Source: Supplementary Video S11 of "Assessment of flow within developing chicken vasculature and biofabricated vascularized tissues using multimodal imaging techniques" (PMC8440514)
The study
The authors culture chick embryos outside the shell, in a transparent PDMS artificial eggshell, and image vessel structure and blood flow with colour imaging, laser speckle contrast imaging and side-stream dark field (SDF) microscopy, combined with flow simulations.

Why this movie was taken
SDF microscopy (LED light, probe touching the surface, no fluorescent marker) was done at several places in the vascular network on embryo development day 4, to follow erythrocytes in single capillaries. Columns (a) to (d) are four locations; the paper lists a crowded vascular region, close to the heart, away from the heart, and the membrane boundary, but the column order is not confirmed. Rows show the same recordings colour coded (yellow to red), in grey scale, and with manual tracking. Blue, green and red lines mark tracks in microcapillaries 1, 2 and 3 of each location. Scale bars 100 µm. Frame interval and playback speed are not given.

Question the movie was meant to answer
How do erythrocytes move along individual microcapillaries, how fast, and does this differ between capillaries and locations?

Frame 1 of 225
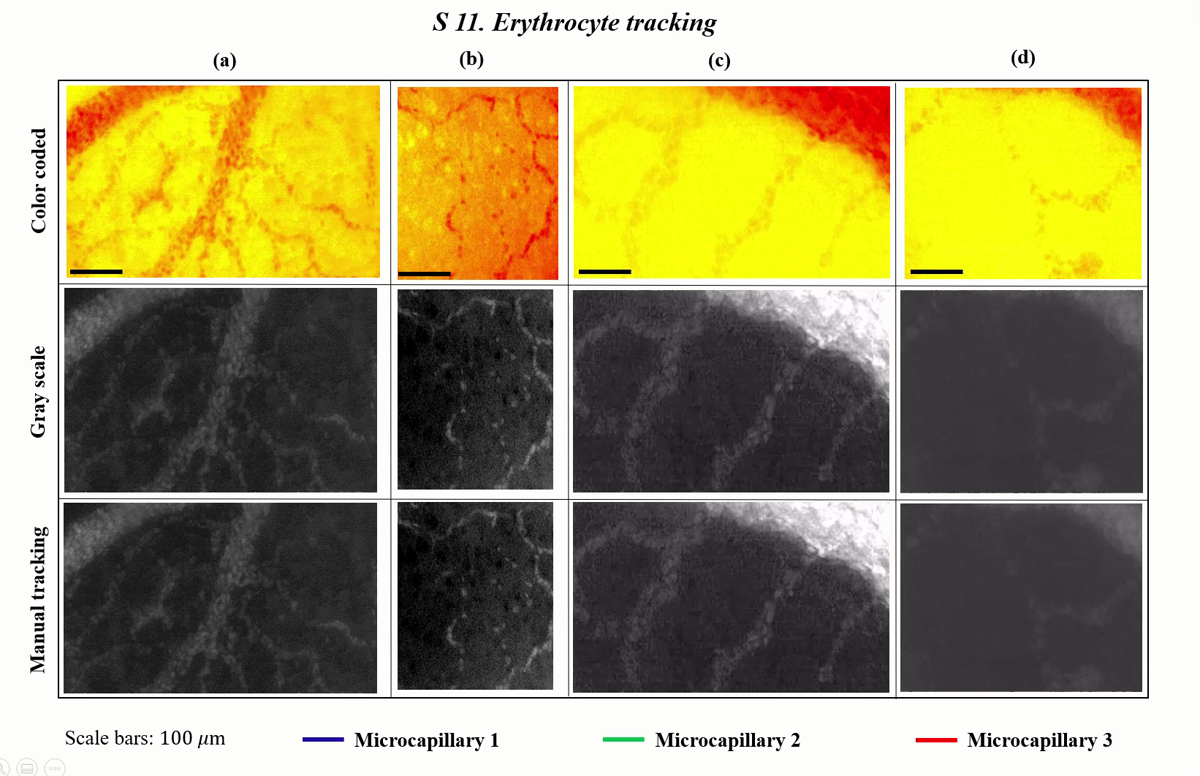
The system is the extraembryonic circulation of a day-4 chick embryo, in which a young beating heart drives blood through membrane vessels that are still remodelling from a capillary plexus into a branched tree. At this age the circulating cells are known to be mostly primitive erythrocytes, which are nucleated, rich in haemoglobin and made in the yolk sac. Their haemoglobin absorbs the SDF light, so the cells themselves provide the contrast (apparently inverted in the grey-scale rows), while the endothelial walls and plasma stay nearly invisible. A vessel therefore shows up only where it holds erythrocytes.

The four sites are filled unequally. In (a), a trunk several cells wide joins finer branches, with a larger vessel at the corner. In (b), thin, broken strings and isolated spots suggest erythrocytes spaced out by plasma, probably in single file. In (c), slender, grainy vessels lie beside a broad, blood-dense region, probably a large vessel, and at least one appears to connect with it. In (d), few vessels are visible, which could mean sparse perfusion or weak contrast.

Tracking will follow individual erythrocytes to test how path and speed vary between capillaries and locations. No tracks are drawn yet, and one frame shows where the erythrocytes are but not their direction or speed.

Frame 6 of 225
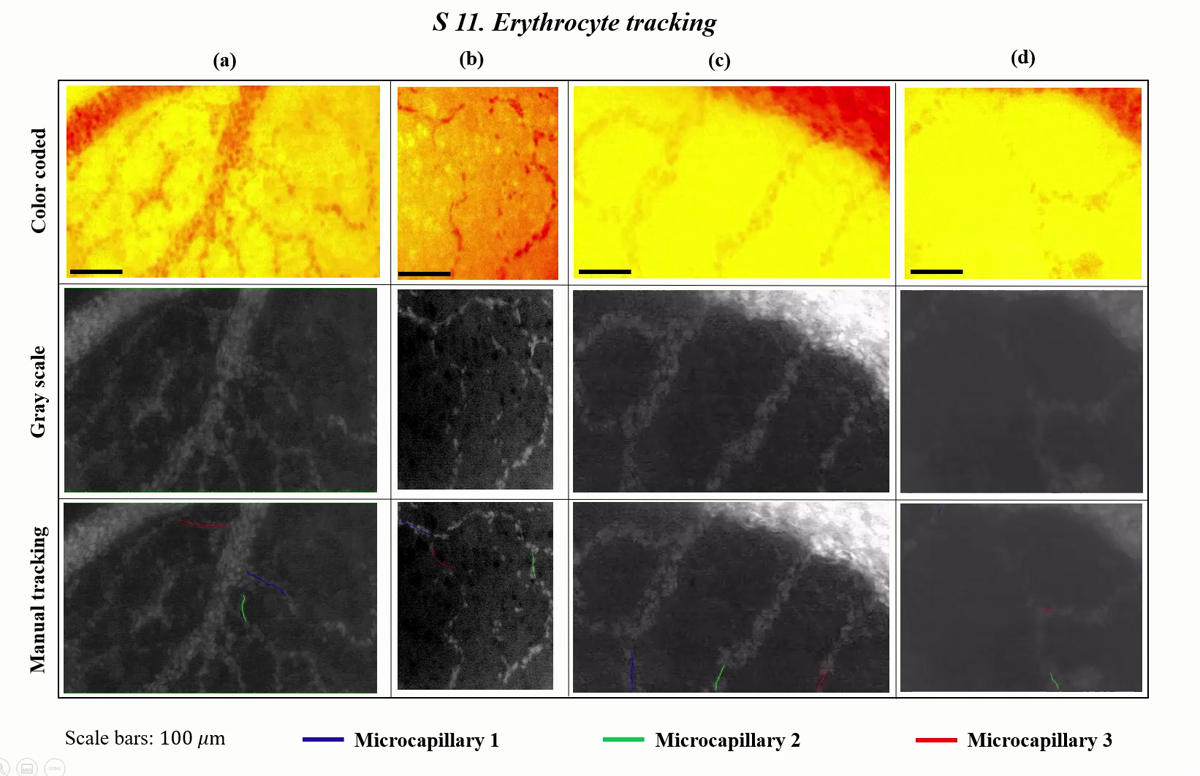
Erythrocytes start to move only now: the recording is still from frames 1 to 5, so the whole change falls in one step. The vessels keep their courses while the cells inside them rearrange, carried by plasma flow. In (b), spaced spots along one capillary have given way to a nearly continuous string, so cells probably arrive in uneven groups separated by plasma. In (c), the vessel margins are redrawn as packed cells shift, which reflects changing filling more than wall movement.

The first tracks now mark paths in all four locations. In (a), they lie in finer vessels beside the trunk and reach roughly 45 to 95 µm; in (c), they reach roughly 40 to 60 µm. If they began together, the longer ones mean faster cells, but start times and playback speed are unknown. The tracks in (c) occupy the ends farthest from the blood-dense region. If cells entered there, the capillaries drain toward the large vessel; later growth should settle this. The grey-scale and tracking rows show different cell positions, so they should not be matched cell for cell.

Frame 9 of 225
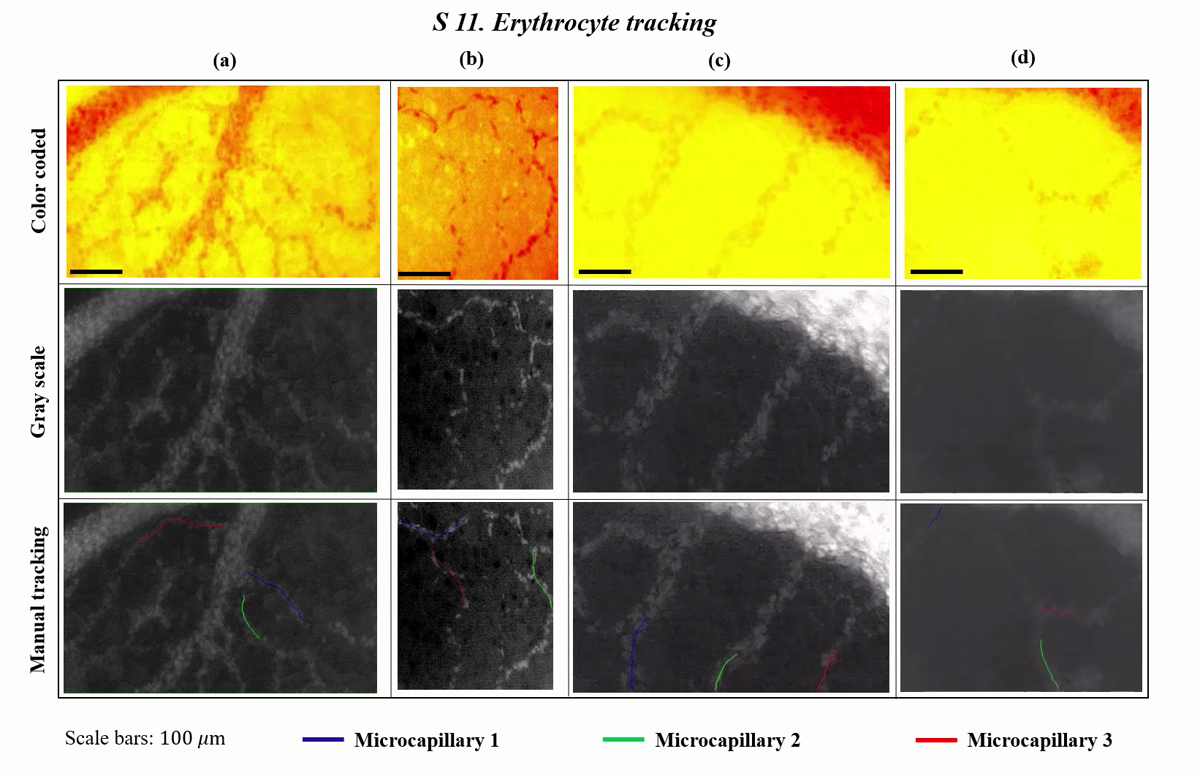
Erythrocytes are moving in consistent directions, and the three capillaries in (c) run toward the blood-dense region. Their tracks keep fixed far ends while the tips advance, and the packed cells themselves shift the same way, which supports the earlier idea that they drain into a large vessel. The tracks in (a) lead the opposite way: all three lengthen away from the trunk, and microcapillary 3 runs alongside the corner vessel. The trunk's own cells also drift away from the corner vessel toward the branches, so the trunk probably feeds them, driven by falling pressure along them.

Speed differs between neighbours. In (c), the cell in microcapillary 1 gains about 80 µm, against roughly 30 and 40 µm in 2 and 3, probably because local resistance and filling differ. The cell in microcapillary 1 covers more than half of this in one early step, which could reflect heartbeat pulsation or uneven manual marking; microcapillary 2 shows no such surge.

In (b), microcapillaries 1 and 3 carry cells along diverging paths. In (d), the short track in microcapillary 1, present since frame 6, leads away from the field's upper edge, while 2 approaches a possible junction where 3 begins.

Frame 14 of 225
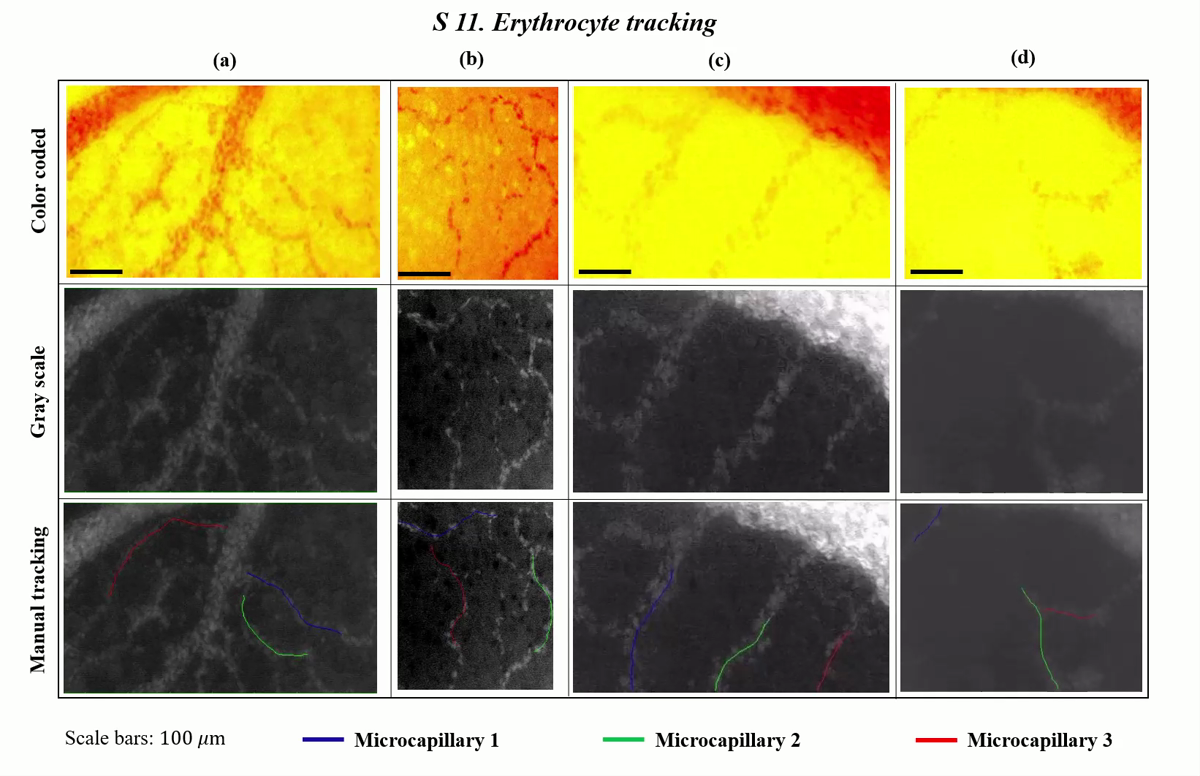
Flow in (a) is pulsatile. In the grey-scale recording the cells of the trunk and of its branches nearly stop at about frames 9 to 10, surge at 11 to 12 and slow again by 14. Vessels on both sides of the trunk slow and speed together, while blood in the corner vessel keeps changing, so this is probably the heartbeat reaching the feeding vessels and not a paused video.

In (d), the tracks mark a probable branch point. The track of microcapillary 2 passes the place where 3 starts and continues onward, while 3 leads away sideways. One inflow may be dividing there, but the visible cells in the side branch barely shift while its track advances roughly 10 µm per frame, so the tracks show route more reliably than speed.

In (c), all three cells move closer to the blood-dense region, which strengthens the drainage reading, although none has entered it. They gain roughly 105, 90 and 50 µm in microcapillaries 1, 2 and 3, so 2 has pulled ahead of 3. The track steps in 1 do not match those in 2, so a shared pulse alone does not explain them; local crowding or manual marking may contribute.

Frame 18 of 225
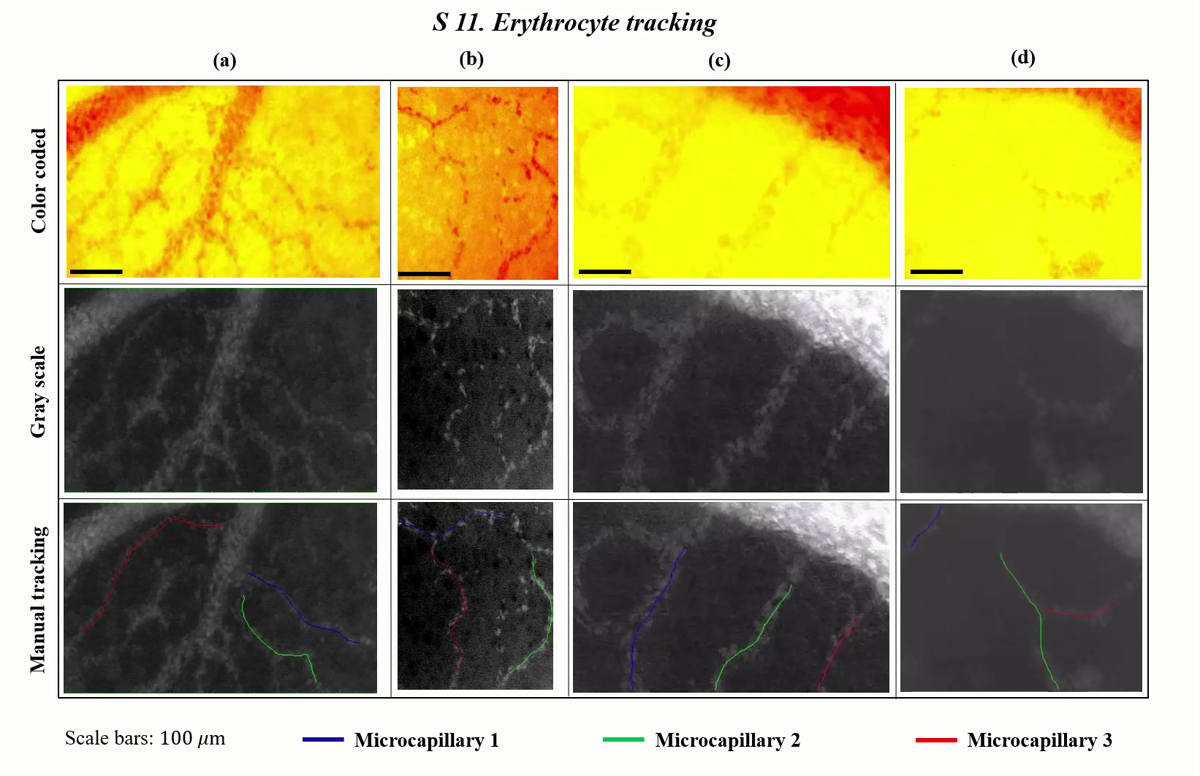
Erythrocytes keep to their routes, but the tracked cells in (c) change pace. The cell in microcapillary 2 gains about 80 µm, against roughly 45 µm in 1 and 25 µm in 3. Per frame, the tracks of 1 and 3 have slowed while 2 has held its pace, perhaps as crowding and resistance shift locally, although one marked cell per vessel cannot show that flow is being redistributed. The visible cells in these vessels take some short steps at the same moment, for single frames only, which uneven video sampling could produce without a pulse. All three still head for the blood-dense region, but none has entered it.

In (a), the track in microcapillary 2 turns sharply and continues away from the trunk, probably at a capillary junction. The track in 1 catches up with a dense cluster of cells ahead of it, although cells this closely confined should not overtake one another, so its length probably overstates how fast visible cells move there. In (d), tracks 2 and 3 move farther apart, supporting a branch point, and 3 bends toward the blood-dense corner. Microcapillary 1's track barely lengthens, perhaps because its cell has left the field. In (b), the grey-scale string has broken into separate cells, so its haematocrit again varies along the capillary.

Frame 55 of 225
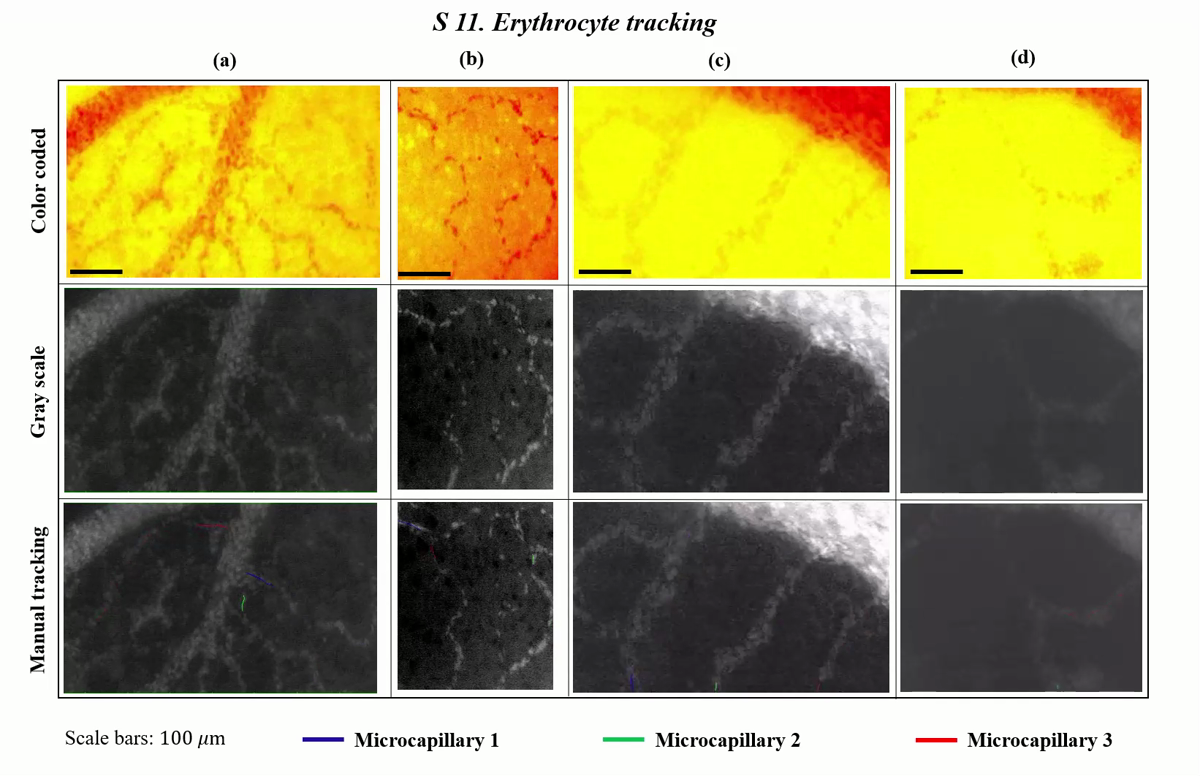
The circulation itself shows no lasting change. Every capillary keeps its course, and erythrocytes still fill the same vessels with the same patchy spacing. The tracks have vanished and restarted at the same points, first at about frames 20 to 21, and have retraced the same routes, so this is a replay of one clip of about 17 frames, not new erythrocytes repeating the journey. Its period is therefore not a heartbeat, and the repeats add no independent measurements. The pulse in (a) is separate from it, because about three surges fall within each pass.

The replay does allow a fairer comparison in (c), because its three tracks start nearly together. Over one pass the cells in microcapillaries 1, 2 and 3 travel roughly 320, 265 and 165 µm, so mean speed differs almost twofold between neighbours, probably through differences in calibre, resistance and crowding. The untracked cells agree: they shift roughly 24, 15 and 6 µm per frame in vessels 1, 2 and 3. All three tracks run toward the blood-dense region without entering it, so drainage remains likely but unseen.

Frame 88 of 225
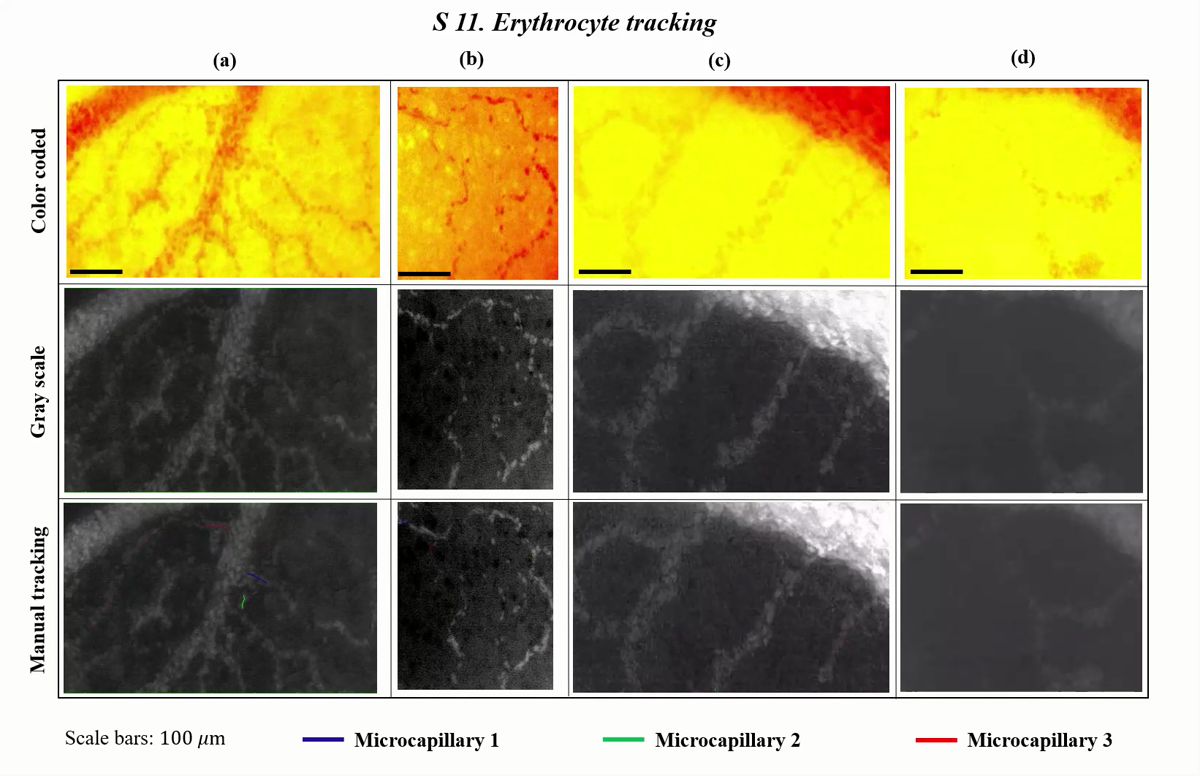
The circulation is in the same steady state as before: erythrocytes still fill the same capillaries, no vessel opens or closes, and the tracks restart along their earlier routes, as expected from a replayed clip.

Another pass refines two readings. In (c), the erythrocytes in microcapillaries 1 and 2 end almost at the margin of the blood-dense region, and 3 stays farther back. This fits drainage into a large vessel, though entry is still not seen. In (d), the track in microcapillary 3 is already in the side branch before the track in 2 reaches the junction. If both came from the same inflow, the junction sends successive cells different ways. The visible cells creep through it much more slowly than the tracks do, however, so the order and timing of the choice are uncertain.

In (b), the cell in microcapillary 2 travels about 280 µm at a fairly even pace, close to that of the visible cells there, so the uneven track steps seen in (c) are not shared by every site.

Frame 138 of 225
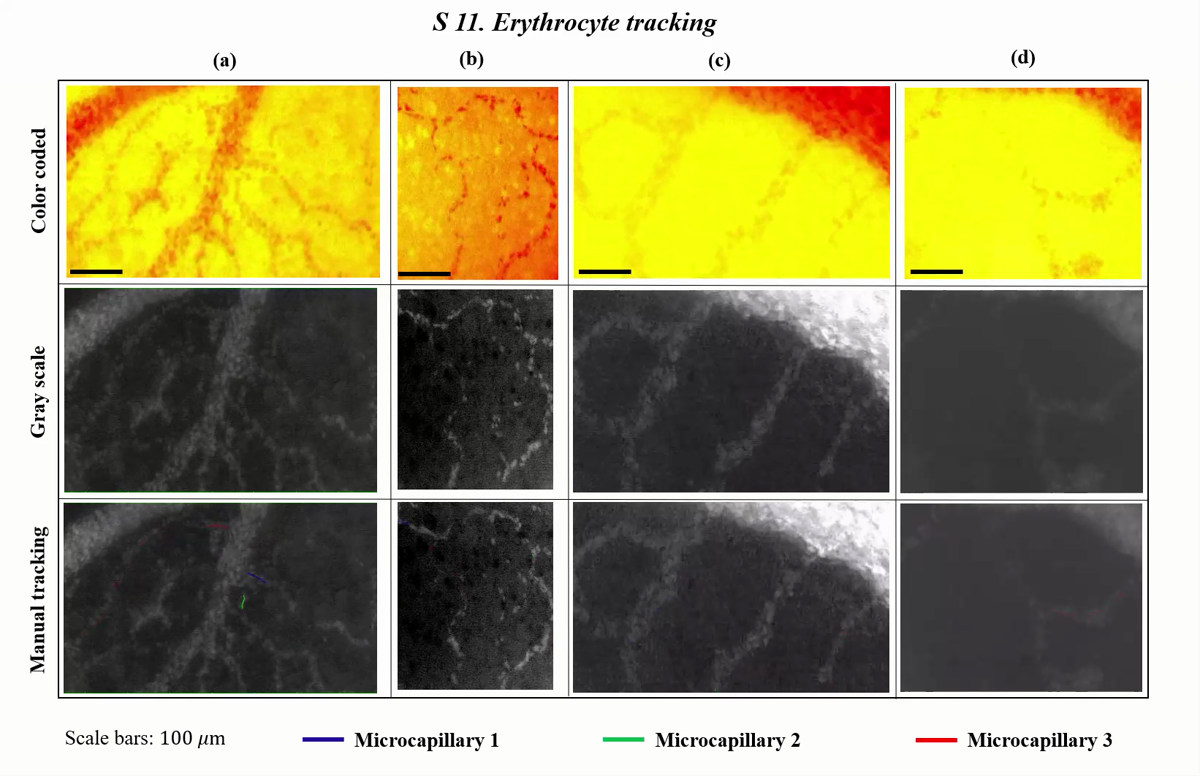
The circulation remains in the same steady state. Erythrocytes fill the same capillaries, the vessels in (c) keep their courses up to the blood-dense region, and the tracks retrace their earlier routes. This is still the replayed clip, so it says nothing about remodelling or slower change in flow.

The replay does show how the tracked cells in (c) share out their pace. In the first half of a pass the cell in microcapillary 1 leads, gaining roughly 175 µm against 115 µm in 2. In the next six frames it gains only about 85 µm, while 2 again gains about 115 µm. This does not rule out a shared heartbeat, because half a pass would span more than one of the surges seen in (a), which recur every five to six frames, and would average them out. Nor is local slowing secure: the untracked cells in vessel 1 move only slightly slower near the blood-dense region than farther from it. Manual marking may therefore exaggerate the slowdown, with local width, side connections or crowding as further possibilities.

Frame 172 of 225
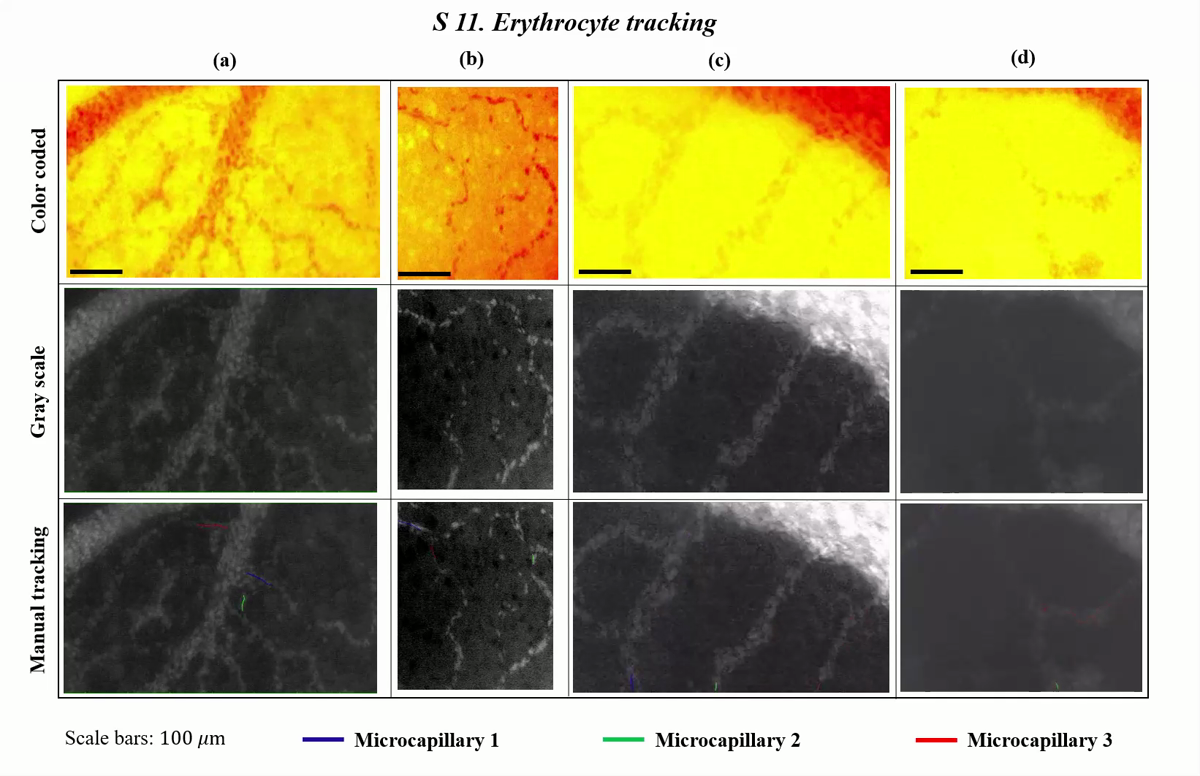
The circulation is still in the same steady state: the erythrocytes run through the same capillaries, no vessel opens or closes, and the replayed tracks have just restarted.

The repeated routes do show that (a) and (c) do opposite jobs. In (a), cells leave from both sides of the trunk and move outward, and the trunk and its branches surge and nearly stop together every five to six frames, so the trunk probably distributes blood like a small artery. In (c), cells converge on the blood-dense region, as expected of tributaries of a collecting vein, and keep streaming apart from single-frame hesitations. Capillaries linking such feeding and draining vessels would keep plasma and erythrocytes moving down a pressure gradient, but neither large vessel is traced to the heart, so vessel identity stays a guess.

Over one pass, the tracks in (a) cover roughly 240 to 390 µm, and the one in microcapillary 2 of (b) about 280 µm, against 165 to 320 µm in (c). These lengths cannot be compared between sites. In (a) the visible cells move only a fraction as fast as the tracks, and scale bars of the same length are drawn on fields that appear to be enlarged by different amounts.

